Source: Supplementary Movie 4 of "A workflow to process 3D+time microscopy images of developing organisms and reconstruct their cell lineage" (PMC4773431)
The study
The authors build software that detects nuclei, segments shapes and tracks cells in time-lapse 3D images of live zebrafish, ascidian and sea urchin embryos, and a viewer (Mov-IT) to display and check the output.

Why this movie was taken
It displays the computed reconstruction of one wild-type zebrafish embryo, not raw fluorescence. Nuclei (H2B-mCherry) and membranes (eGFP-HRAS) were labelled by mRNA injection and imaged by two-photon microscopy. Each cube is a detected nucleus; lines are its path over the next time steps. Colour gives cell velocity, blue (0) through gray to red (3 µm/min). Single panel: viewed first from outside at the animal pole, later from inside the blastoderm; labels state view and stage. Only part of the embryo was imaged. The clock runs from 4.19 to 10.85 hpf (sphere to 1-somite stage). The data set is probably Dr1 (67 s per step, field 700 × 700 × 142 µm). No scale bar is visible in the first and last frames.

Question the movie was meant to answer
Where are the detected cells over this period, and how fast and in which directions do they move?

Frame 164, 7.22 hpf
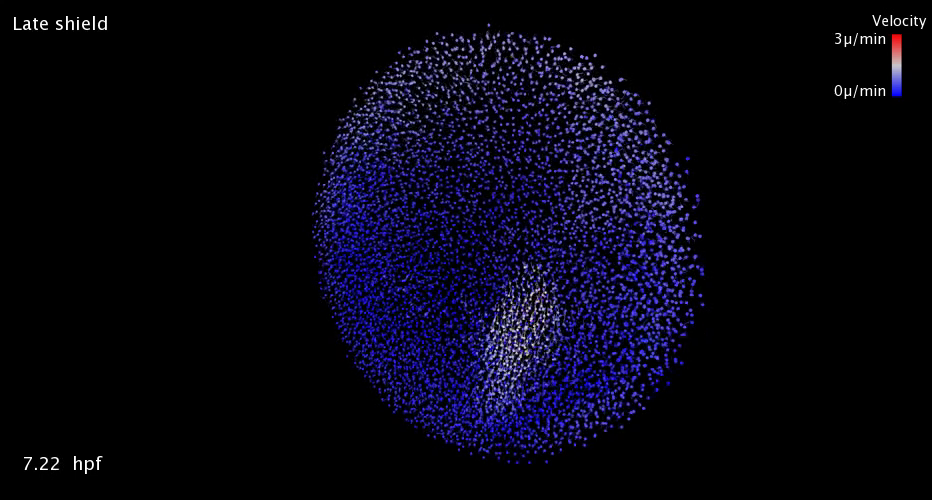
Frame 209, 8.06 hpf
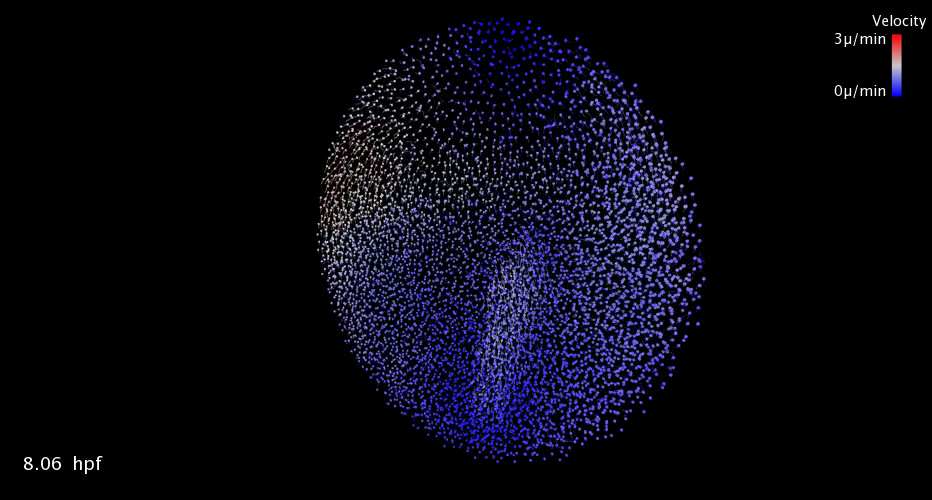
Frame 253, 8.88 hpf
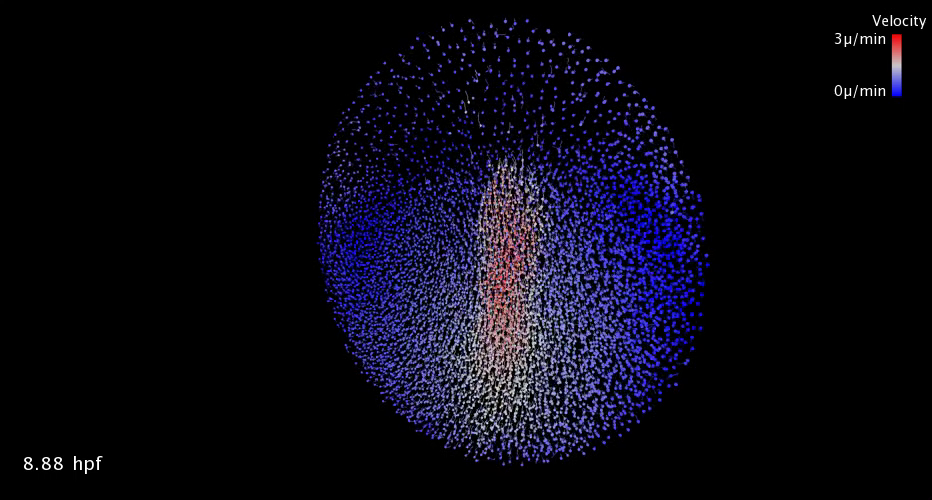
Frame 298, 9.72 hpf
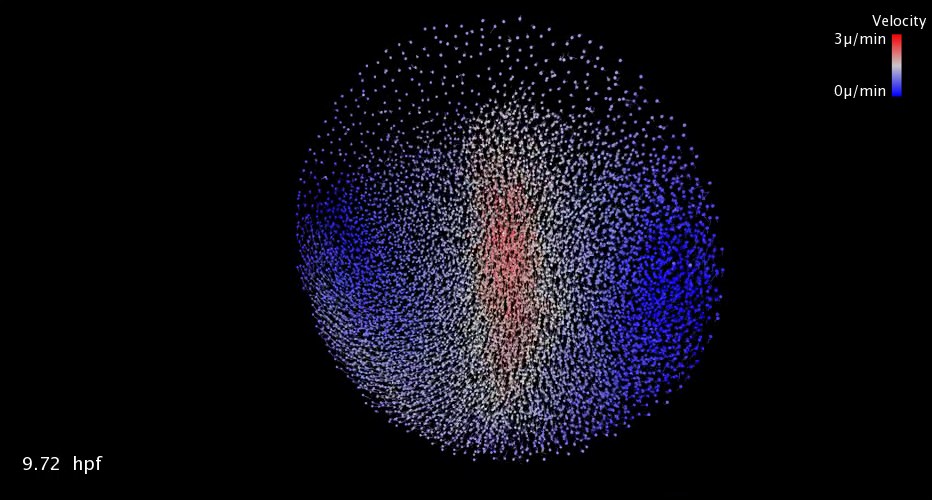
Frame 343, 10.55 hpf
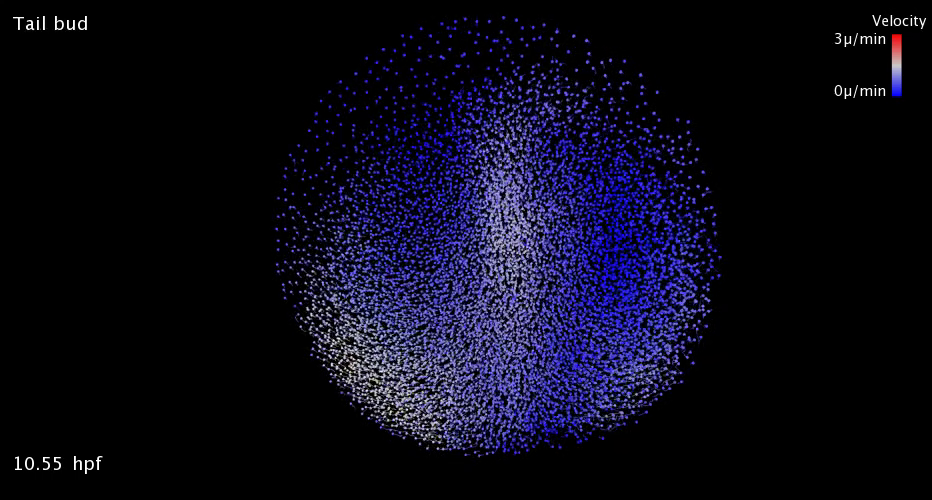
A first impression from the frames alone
The sharp edge of the axis turns into a broad lateral speed gradient, starting at the rear. Seen: until about 8.4 hpf the moving column has abrupt sides against slow neighbours. From about 8.56-8.75 hpf, intermediate-speed cells appear beside its base, and by 9.33-9.51 this halo flanks most of the column. Inference: mechanical coupling between axial mesendoderm and neural or paraxial tissue may increase and spread from posterior to anterior, or paraxial mesoderm may be arriving and moving forward by itself. The notes record the lateral grading but not its rear-to-front order.

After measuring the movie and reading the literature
Tissue beside the fish axis reverses, rear first
In this one zebrafish embryo the speed halo that spreads forward beside the growing axis marks neighbouring tissue switching from backward to forward motion, first at the rear and about 40 minutes later at the front, mostly because a broad forward shift was added to a speed gradient that was already there.

Three tests the finding needs could not be run: separating layers or cell types, a second zebrafish, and a perturbation. What follows is the motion of one embryo; its cause is untested.

The first reader saw a halo of intermediate speed appear beside the base of the axial column and spread forward. Calibrated colour confirms this. The rear flank speeds up from frame 226, while the front flank first slows, to about 0.2-0.35 µm/min at frame 236, and then climbs to about 1.0.

The dip gives the explanation, because colour shows speed without direction. Tracking the dots, which agrees with the colours, shows the flanks moving backward and then forward, with one sign change at 16 of 16 positions. The rear turns near 8.0 hpf and the front near 8.75 hpf; 13 of 14 steps are in order. Membranes in the raw movie of the same embryo go from backward at 13 of 14 positions to forward at 14 of 14. The slow neighbours at 8.4 hpf were partly tissue passing through zero.

Two results narrow the claim. First, a uniform shift added to the starting gradient predicts 9 of 14 turning times within 4 frames and all within 12, so no actively spreading process is needed. Second, about two thirds of the flank's shift is shared by tissue far to the side, so a blastoderm-wide movement is likely involved. A roll of the whole embryo is unlikely to be the sole cause: near frame 210, large inner nuclei, probably yolk syncytial, move forward in the front half while membranes there move backward at 6 of 6 positions. Shear also doubles at 6 of 6 levels.

The edge softens but a step remains. Slip between column and flank falls at the three front levels, by 8-25%, and rises at the two rear ones. Stronger coupling is neither required nor excluded. Arriving paraxial cells are not seen as a second population, but the test is limited. That the front halo is epiblast is inferred from 6 of 8 frames, with one ambiguous.

The source paper shows the final direction pattern in Fig. 2d and, in the passages read, nothing on onset or order. The nearest paper opened, PMC12227548, already reports opposing neural plate flows meeting at a stagnation point at 8.5 hpf and a switch to forward forces. What remains is the timing along the flanks and the slip record in one embryo: a new case of a known kind.

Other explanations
(1) Axis-flank coupling increases and spreads forward. FOR: flank joins forward motion, rear first; slip falls 8-25% at 3 of 5 levels. AGAINST: slip rises at 2 of 5 levels, both at the rear where the change starts; a uniform shift gives most of the order. About 20%, not excluded.

(2) Paraxial mesoderm arrives with its own edge. FOR: plausible at the rear; Movie 11 tags only early-entering hypoblast, so untagged mesoderm is possible. AGAINST: rear flank windows have one main correlation peak and narrow speed spread, SD 0.04-0.11 in 20 of 20 flank windows, and no second step. The zero line moves at about 8 µm/min against about 2 for cells; this is weak evidence, since a uniform shift moves a zero line at any speed. Displayed velocity may be smoothed. About 10% as main cause.

(3) Whole-embryo or whole-blastoderm roll. FOR: a rigid-rotation fit absorbs most of the flank rise. Far-lateral tissue shifts by about 1.0 of the flank's 1.5-1.6 µm/min, so about two thirds is shared across the field. AGAINST: a far-lateral shift alone predicts crossing 4-20 frames late at 11 of 14 positions and never at 3 of 14; shear doubles at 6 of 6 levels. In Movie 1 at about frame 210, large inner nuclei (yolk syncytial, inferred) move forward at 1.05 and 0.80 px/frame in the two front quarters (n = 22, 26), while membranes at y60-140 move backward at 0.4-0.8 px/frame at 6 of 6 positions. Yolk and blastoderm are thus not rolling as one body then. Whole-embryo roll as sole cause 5%; a blastoderm-wide shift as a large part 55%.

(4) Camera or display artefact. AGAINST: colour and motion agree, raw channel agrees. Under 3%.

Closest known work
PMC12227548 (Inman et al. 2025; opened by passages) is the nearest. Same: in the zebrafish anterior neural plate, backward flow in front and forward flow behind meet at a midline stagnation point at 8.5 hpf, with vortices either side; rotational flow subsides after 8.75 hpf; their model switches from opposing to parallel forward forces at about 8.5 hpf. They attribute it to E-cadherin-dependent drag and convergence-extension. Left as new, in passages read: only the timed advance of the zero-velocity line along both flanks, its near-fit by gradient plus uniform shift, and slip over time, in one embryo.

PMC8481280 (opened by passages): velocity fields and left-right curl from 8 hpf; no flank reversal sequence in passages read.

PMC5635970 (Smutny 2017): not openable; known only through citation in PMC12227548, so overlap is unchecked.

PMC12509490: title and opening only.

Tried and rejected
Rigid-rotation subtraction: removes most of the flank rise, against my reading of local change; kept as an upper bound because axis flow contaminates it. Far-lateral shift alone: fails at 14 of 14 positions (late at 11, never at 3). Uniform flank shift: fits 9 of 14 within 4 frames, so I dropped the stronger claim of an active wave. Far-lateral sites do not reverse cleanly: 2 of 14 never turn forward and several fluctuate around zero or turn back after frame 274. Two-peak correlation: no clean fast peak under the column, so one flank peak does not exclude a sparse second layer. Dot speed spread: limited by possible smoothing. Movie 11 tag: incomplete, as fast rear column is largely untagged. Movie 1 texture tracking: weak peaks and outliers at right y100-220; y60 left crosses before y100 left, against strict order; the two movies' coordinates were not registered. Rear inner nuclei turn forward gradually, not ahead of rear tissue. Movies 5 and 12 are ascidian.

